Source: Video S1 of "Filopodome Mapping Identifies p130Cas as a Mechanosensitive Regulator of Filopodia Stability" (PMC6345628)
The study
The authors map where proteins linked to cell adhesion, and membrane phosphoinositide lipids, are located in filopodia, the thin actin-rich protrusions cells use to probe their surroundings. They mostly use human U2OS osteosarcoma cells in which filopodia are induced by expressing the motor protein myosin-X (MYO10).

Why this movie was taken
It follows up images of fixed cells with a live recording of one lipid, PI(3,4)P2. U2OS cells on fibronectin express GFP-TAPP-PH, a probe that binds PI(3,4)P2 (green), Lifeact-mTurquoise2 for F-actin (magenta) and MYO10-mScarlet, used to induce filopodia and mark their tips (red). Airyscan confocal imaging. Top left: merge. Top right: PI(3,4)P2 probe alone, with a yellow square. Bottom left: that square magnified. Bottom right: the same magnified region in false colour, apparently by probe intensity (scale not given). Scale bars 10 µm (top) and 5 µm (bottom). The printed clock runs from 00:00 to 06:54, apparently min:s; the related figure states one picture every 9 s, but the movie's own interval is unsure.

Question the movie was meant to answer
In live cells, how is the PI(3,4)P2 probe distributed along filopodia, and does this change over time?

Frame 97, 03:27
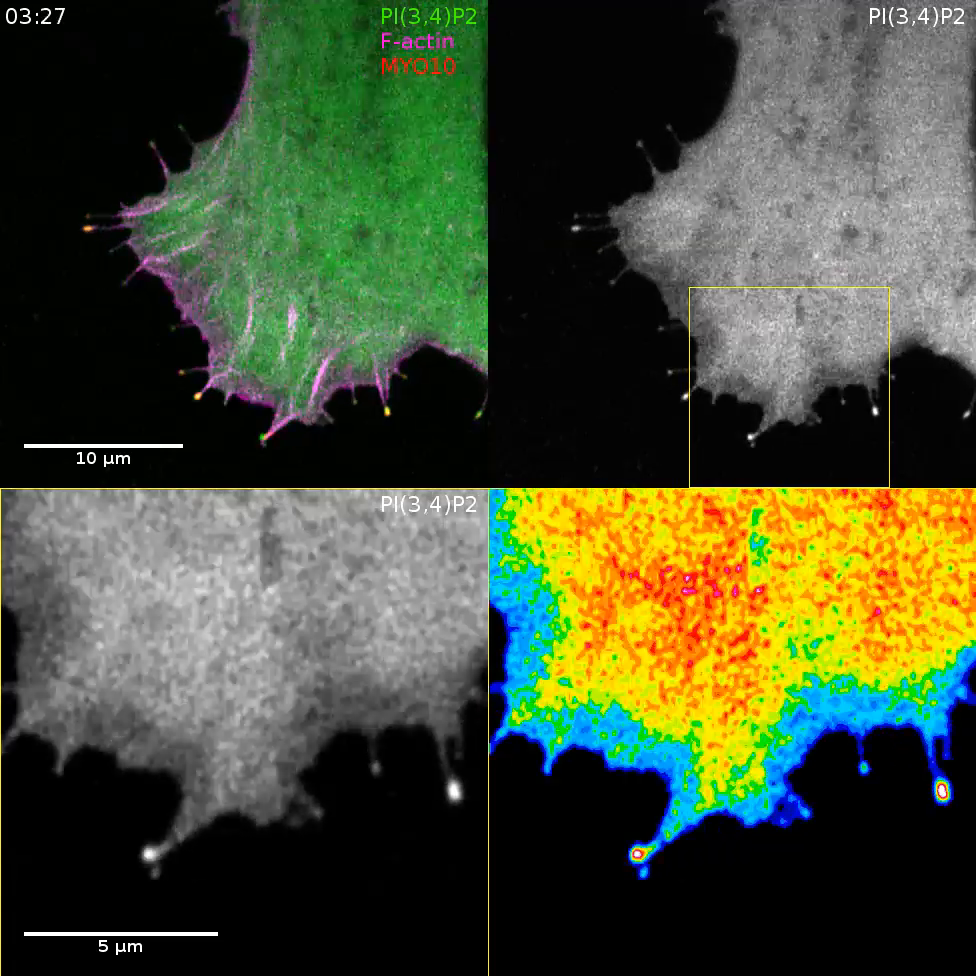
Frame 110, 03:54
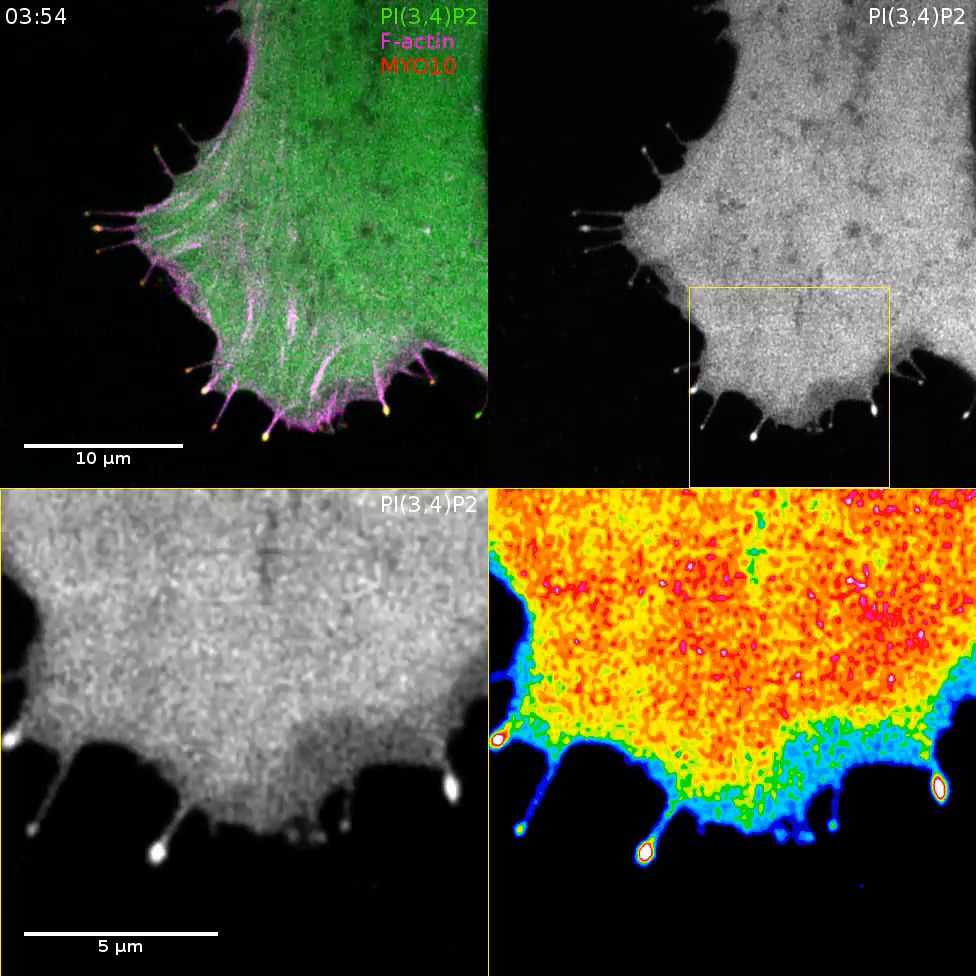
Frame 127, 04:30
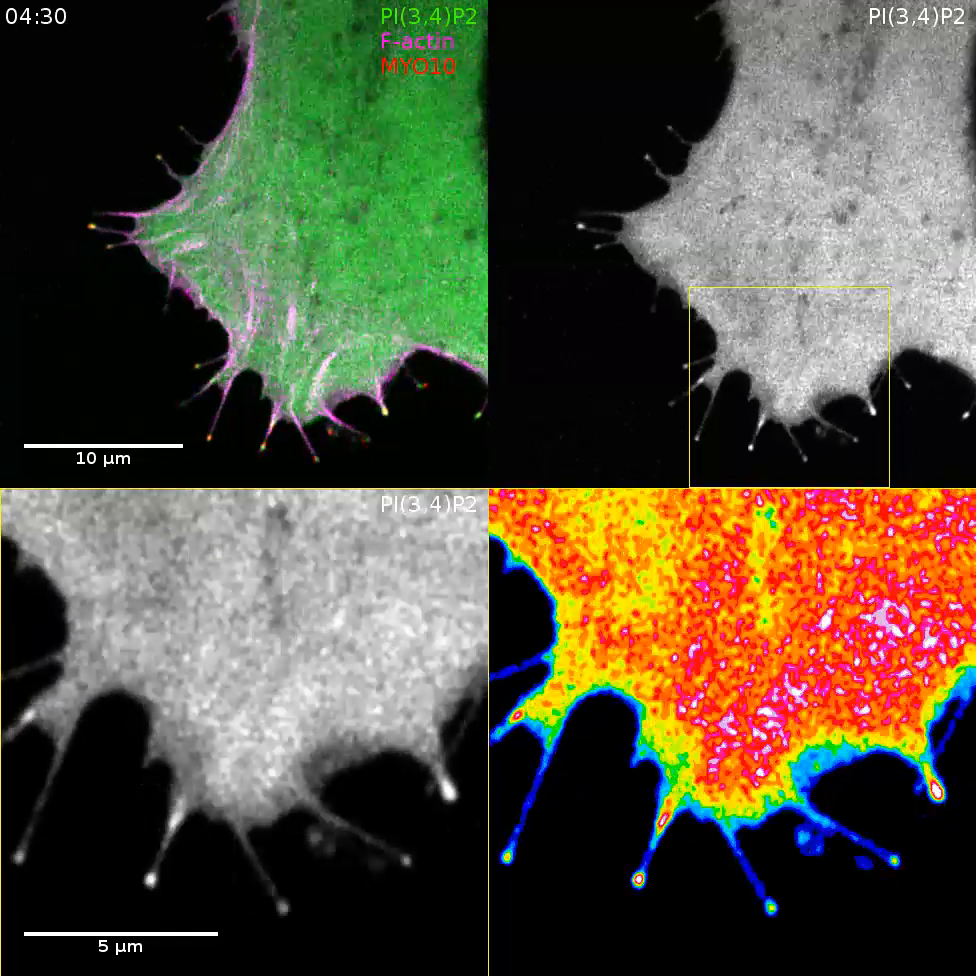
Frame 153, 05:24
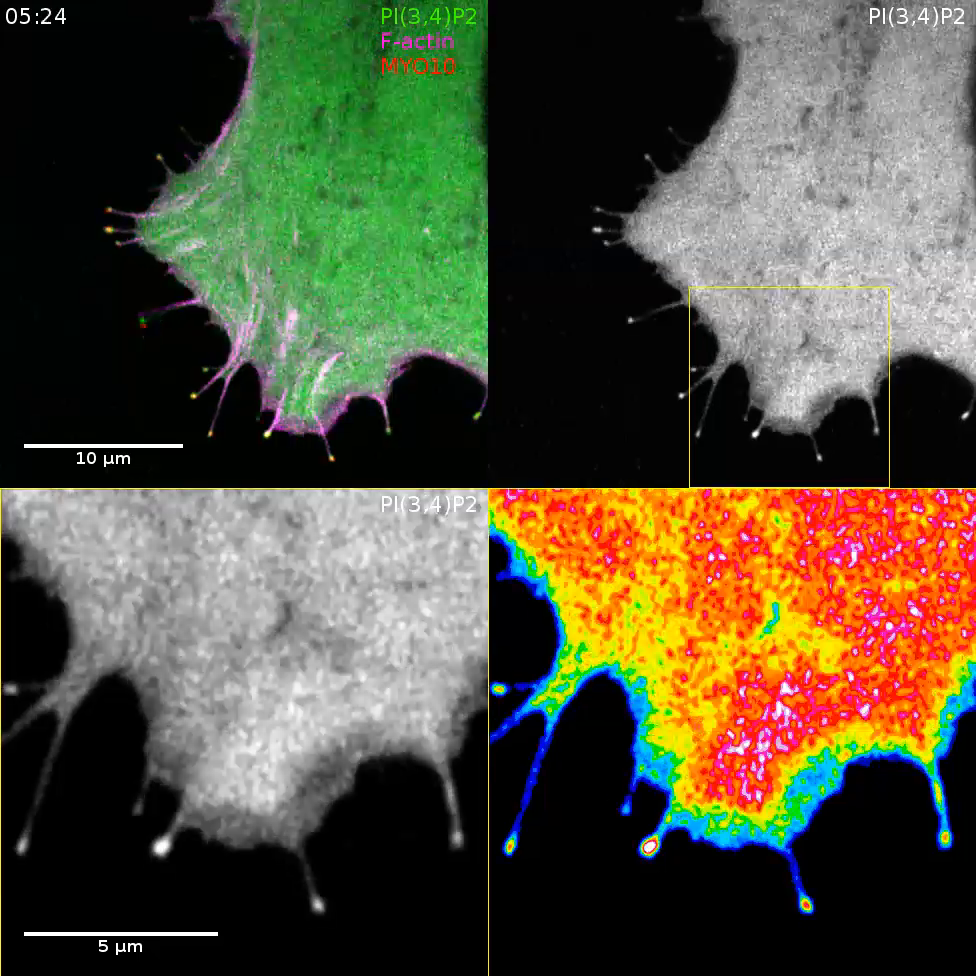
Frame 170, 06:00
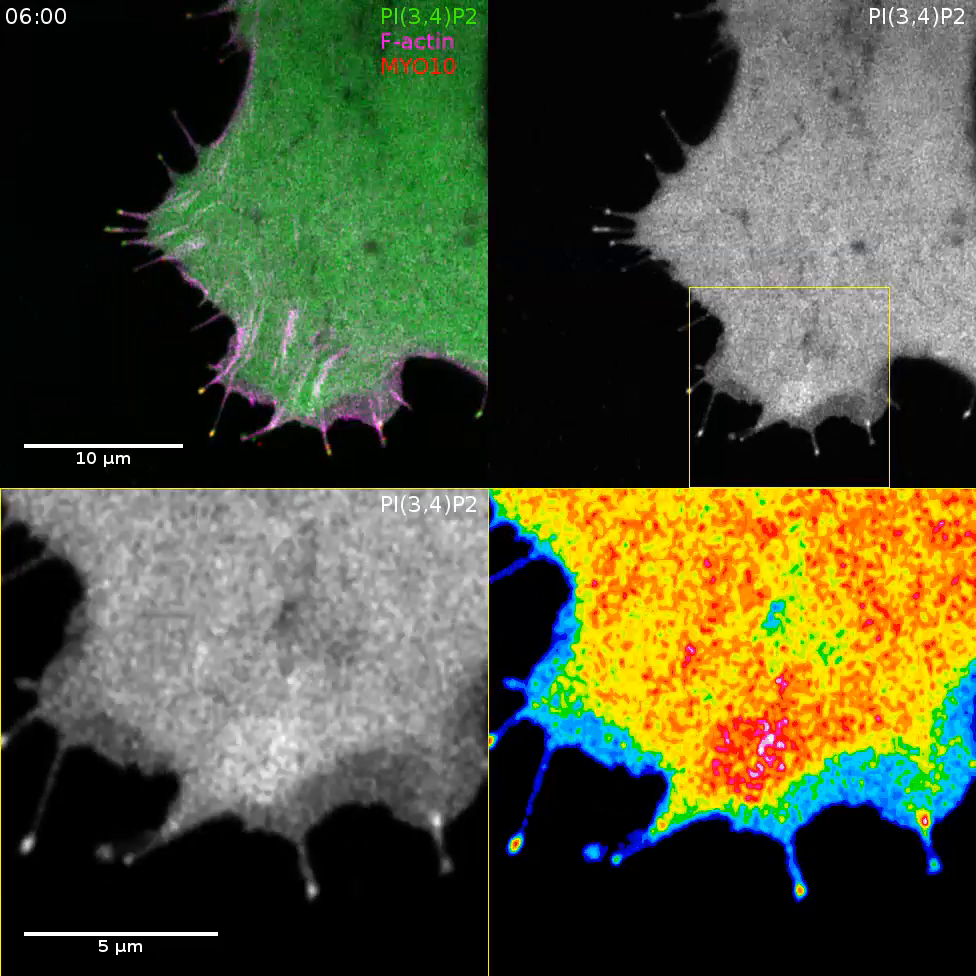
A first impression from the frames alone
A PI(3,4)P2 patch left behind a relaunched tip appears to catch up with it within about 18 s. Seen: at 04:21 there is one strong site. At 04:30 an enriched tip stands about 1.4 µm ahead, with a streak at the old site. At 04:39 a weaker shaft spot lies roughly 0.7 µm farther out than that streak. By 04:48 it is barely separable from the tip, which is enriched again. The notes recorded the patch as lingering; these frames suggest it then moved forward or was handed over. Inference: a lipid-rich or probe-binding cluster may move tipward, perhaps with MYO10 or integrin cargo, at roughly 0.1 µm/s. A neighbouring filopodium sliding alongside, or the streak fading while a new spot forms, could look the same.

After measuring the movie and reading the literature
Lipid probe lingers after MYO10 leaves relaunching filopodia
In 1 of 3 stalled cell-surface spikes that shot out again, a leftover spot of lipid probe appeared halfway to the new tip and then vanished as if catching up; in the other two the leftover patch stayed put and faded, and in all three the motor protein MYO10 dimmed at the leftover site before, or no later than, the lipid probe.

The catch-up claim rests on 1 of 3 relaunches in one cell. No test here can prove that the same lipid or probe molecules moved: that needs photoconversion, faster sampling or a membrane marker.

Myosin-X filopodia often stall and grow again. Between 04:21 and 04:30 a filopodium whose bright tip had sunk back to the lobe margin relaunched, leaving probe behind. Each printed time is one exposure repeated over four or five frames. At 04:30 a streak stood at 1.03 µm and the tip at 2.63 µm. At 04:39 the streak was gone, with a spot at 1.78 µm and the tip at 2.68 µm. At 04:48 only a bright tip at 2.47 µm and a faint shoulder remained. The geometry the first reader described is real; motion, about 0.08 µm/s, is inferred from two positions.

Three measurements go against a travelling patch. Total probe signal falls, and saturation prevents a budget. On the right-hand filopodium the patch stayed in place about 45 s while the new tip advanced, then faded. On the left the patch faded while the tip filled, with no comparable spot between. I also failed to obtain a chance rate for such spots.

MYO10 adds a point the reader could not see. At 04:30 it was at both sites; at 04:39 it was almost only at the tip, and the shaft spot showed none. The channel offset, about 2 s from a noisy fit, would shift it only about 0.2 µm. On the right, MYO10 at the patch fell from 57 to 6.5-15 while the probe there was still bright and actin unchanged; on the left the order is similar but contaminated by cell-edge signal. So the reader's suggestion of movement with MYO10 cargo is not supported. This uses a compressed colour merge, so faint MYO10 may be missed.

My reading is a split tip complex: MYO10 goes to the new tip, and the leftover probe pool relaxes, fading in two cases and perhaps partly shifting forward in one. Fading plus an unrelated new spot is a serious rival.

The paper uses the movie only for tip enrichment; text, Figure 3 and both supplements show no more. The nearest opened work defines second-phase elongation as a new MYO10 punctum emerging from an old one, at similar speed. What remains new is the order in which MYO10 and the lipid probe leave the old site, suggested but not established.

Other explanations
1. Old patch fades and an unrelated spot forms nearer the tip: 30%. For: events 2 and 3 fade in place, falling total. Against: coincidence within one interval.
2. Membrane bulge or thickening without lipid enrichment: 12%. For: no membrane marker in the movie; the paper's plasma-membrane map is itself somewhat tip-rich. Against: no local actin peak at the spot, weak evidence.
3. Cluster carried by MYO10: 5%. For: tipward MYO10 movement is known. Against: no MYO10 at the spot. Channel offset regression, 116 tips: -2.3 s (95% -3.3 to -1.4, r -0.31), about 0.2 µm at this speed; detection was noisy. MYO10 below display threshold cannot be excluded.
4. Unresolved second filopodium sliding alongside: 5%. Only one shaft resolved outside the cell, though two strands meet at the base.
5. Splice or display artefact: 3%. Against: spot is in every copy and both panels.

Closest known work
Nearest: PMC11527427 (opened at passages): U2OS, MYO10; second-phase elongation is a new punctum emerging from an existing one, median 110 nm/s; puncta merging or splitting is acknowledged and excluded. Same: split-and-relaunch. Left as new: what a PI(3,4)P2 probe does at the abandoned site.
PMC5651867 (opened at passages): multi-cycle MYO10 extension from a tip adhesion; integrin and Arp2/3 translocate to the tip. Differs: no PI(3,4)P2; emphasises direction change.
PMC5077179 (opened at passages): tipward MYO10 at about 0.9 µm/s, tied to PI(3,4,5)P3. Differs: about ten times faster, other lipid.
PMC6345628, the source (opened): tip enrichment only.
PMC4589889, PMC10022686 and PMC8456781 were seen as abstracts only.

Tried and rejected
Frame repeats or blending as the cause. Flicker, normalised to body signal. Channel delay hiding MYO10: too small, noisy fit. Mass conservation as proof of delivery: rejected, saturation and cell edge. Same step in two sibling relaunches: absent. Base rate of MYO10-free probe spots by automatic blobs: failed, 980 of 1583 detections lacked MYO10, and the listed ones lie largely along the cell margin, so no chance rate for such a spot is available. Literature on bulges travelling along filopodia: nothing close.

